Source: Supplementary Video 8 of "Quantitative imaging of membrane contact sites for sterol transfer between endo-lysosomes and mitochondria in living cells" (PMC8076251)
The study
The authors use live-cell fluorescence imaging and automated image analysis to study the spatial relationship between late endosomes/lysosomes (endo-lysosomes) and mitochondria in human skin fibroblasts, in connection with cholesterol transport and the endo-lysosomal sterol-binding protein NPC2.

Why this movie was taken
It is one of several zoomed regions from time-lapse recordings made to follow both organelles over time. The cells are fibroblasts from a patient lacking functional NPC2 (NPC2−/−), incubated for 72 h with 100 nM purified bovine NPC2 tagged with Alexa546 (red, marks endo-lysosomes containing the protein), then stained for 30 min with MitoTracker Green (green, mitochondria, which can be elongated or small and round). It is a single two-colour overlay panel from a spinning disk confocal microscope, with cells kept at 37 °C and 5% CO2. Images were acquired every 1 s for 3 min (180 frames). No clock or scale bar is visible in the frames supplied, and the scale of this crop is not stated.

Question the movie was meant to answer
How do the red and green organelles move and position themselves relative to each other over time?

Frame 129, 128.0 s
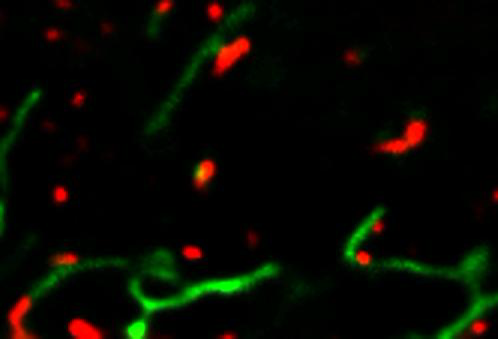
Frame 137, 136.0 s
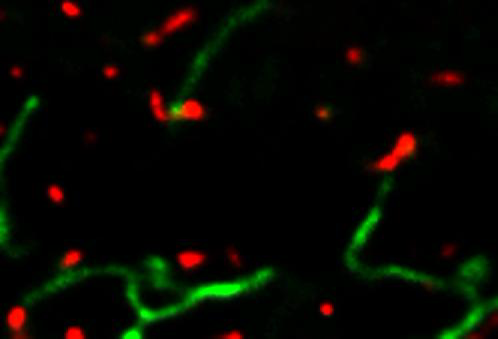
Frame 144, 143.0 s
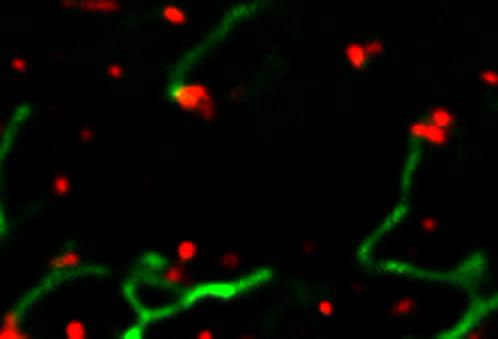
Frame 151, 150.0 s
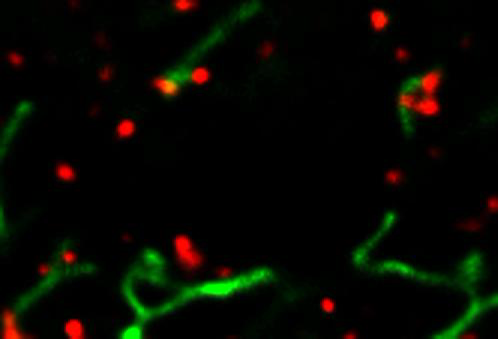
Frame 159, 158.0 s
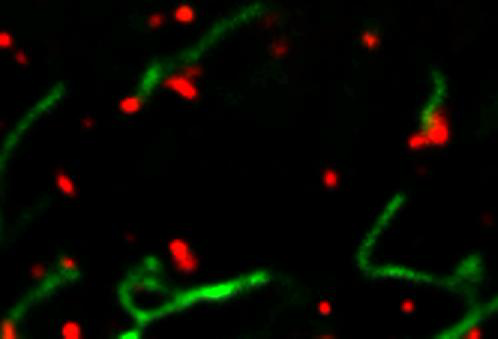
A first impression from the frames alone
Thin extension drawn out with an endo-lysosome cluster, then division where the thin and thick parts meet. Frames: a dim, thin extension grows from the tip toward the cluster from about 135 s. It brightens and stays at the cluster as this shifts, and a kink marks where it joins the thicker shaft. By 145 s a gap has opened there, and the distal piece stays with the cluster. Established knowledge: motor-pulled mitochondrial tubules exist, and drawn-out thin tails can be cut by Drp1. Inference: endo-lysosomes carrying supplied NPC2 may supply the pulling force, so division would be a mechanical result of the association. The brief loss of contact at 139 s and slight easing back before the break argue against simple snapping and leave mitochondrial motors as an alternative.

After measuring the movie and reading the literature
Mitochondrial branch grows, touches lysosomes, then pinches off
In one event, a mitochondrion pushed out a faint extension that met a lysosome cluster, brightened, and then broke off and travelled with the cluster; but the same tip made most of its advances without touching a lysosome and twice touched one without breaking, so the movie does not show that lysosomes pulled it apart.

Who pulled whom cannot be settled here. A lag test between cluster and tip was uninformative, nothing labels motors, Drp1 or ER, and this is one event in one cell.

The division itself is real. In Video 8 a hooked mitochondrion pushes a faint extension about 1.7 um further in one second (f135-136), touches an endo-lysosome cluster, loses it at f140, regains it and parts from its distal piece at f145-147. Piece and cluster then move together, 44 and 43 pixels by f150, while the stump stays. The arm dims locally as the gap opens, so the exact frame is uncertain, but both ends are soon bright and far apart.

Two parts of the description change. 'Thin' is really 'dim': width is not resolved. And the contrast had largely gone before division. From f136 to f144 the distal part gained about 27k units of green while the proximal arm lost 24k. This fits filling from the parent, although the total can vary by about 15% without any extension. The cut lay near the earlier dim neck, about 71 pixels along the arm.

The same tip is its own control. Of 18 fast advances before the later re-contact, 14 had no endo-lysosome at either end, 3 began in contact and 1 ended in contact. Of three contacts with large endo-lysosomes, one ended in division. While the gap opened, the cluster moved toward the mitochondrion. Video 3 divides near a grown tip with no endo-lysosome at its far end; Videos 6 and 7 show tip contacts without division. The full sequence appears in 0 of 4 other movies.

Against this reading, the largest advance (44 pixels) ended in contact, the cluster stepped outward just before the break, co-movement followed, and the second parting at f176 also had a small red vesicle at the tip. A small endo-lysosome sits in the gap, but is seen only after it opened.

The likeliest account is mitochondrial tubulation followed by ordinary division, with the endo-lysosomes sharing the track or tethering the tip; that mechanism is inferred.

The paper reports mitochondrial fission and suggests shared motor pulling for another movie, but does not describe this event; region 8 is only boxed in Fig. 7A and Figs 8-10 do not mark it. The nearest opened paper, on tail-autotomy fission, already has tubules that extend, retract or detach at their base, and names hitchhiked organelles as a source of pull. What remains is one example with a labelled endo-lysosome cluster at the tip.

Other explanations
1. The cluster pulls or holds the tubule and this load promotes division: about 22%. For: the contact, co-movement and large advances above. Against: 14 of 18 advances without contact; 2 of 3 large contacts without division; inward motion at the break. Brief relaxation does not exclude earlier sustained pulling.
2. A separate dim mitochondrion carried by the cluster touched and left: about 12%. For: green fuzz on the cluster before contact; later approach and parting. Against: reciprocal brightness change, within about 10-15% precision; growth from the tip in successive frames. Matrix continuity untested.
3. The small endo-lysosome at the gap causes fission: about 4%. Against: seen only after the gap opened; earlier arrival between frames possible.
4. Gap is only focus or compression: about 2%. For: local dimming at f145-147. Against: bright ends far apart at f149-150.

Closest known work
NEAREST: PMC10998583 (opened, passages), tail-autotomy fission: a thin tubule protrudes, then disconnects at the body-tubule junction or within the tubule, or retracts; about 6-14% of natural fissions; tensile force, DRP1/MFF and ER wrapping; says motors or 'hitchhiked organelles' can elicit tubulation. Left as new: only a labelled endo-lysosome cluster seen at the tip in one event, and brightening of the extension before division.
PMC7478960 (opened, passages): KIF5B-driven tubules that extend, retract and can thicken. No lysosome role in the passages read.
PMC8429648 (abstract only): lysosomes recruited to the division site; here the cluster is at the far tip.
PMC9314359 (abstract only): induced mitochondria-lysosome contacts cause fission; no tip pulling stated.
Guo 2018 Cell, cited by PMC10998583 for pulling by motors or hitchhiked organelles, was not opened and could narrow the novelty further.

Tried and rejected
Duplicate or spliced frames, drift, saturation as source: rejected. Width as measure of 'thin': unresolved. Bright-threshold arm length: fails late as the arm dims. Automatic path end at several frames f137-144 ran into green fuzz on the cluster; values not used. Whole-field focus dip at f145-147, my first idea: not supported, other regions hold steady. Lag test: uninformative. Red vesicles obscuring green: undecided, green under a corner vesicle ranged 16-133, so green inside the cluster was not used to place the tip.

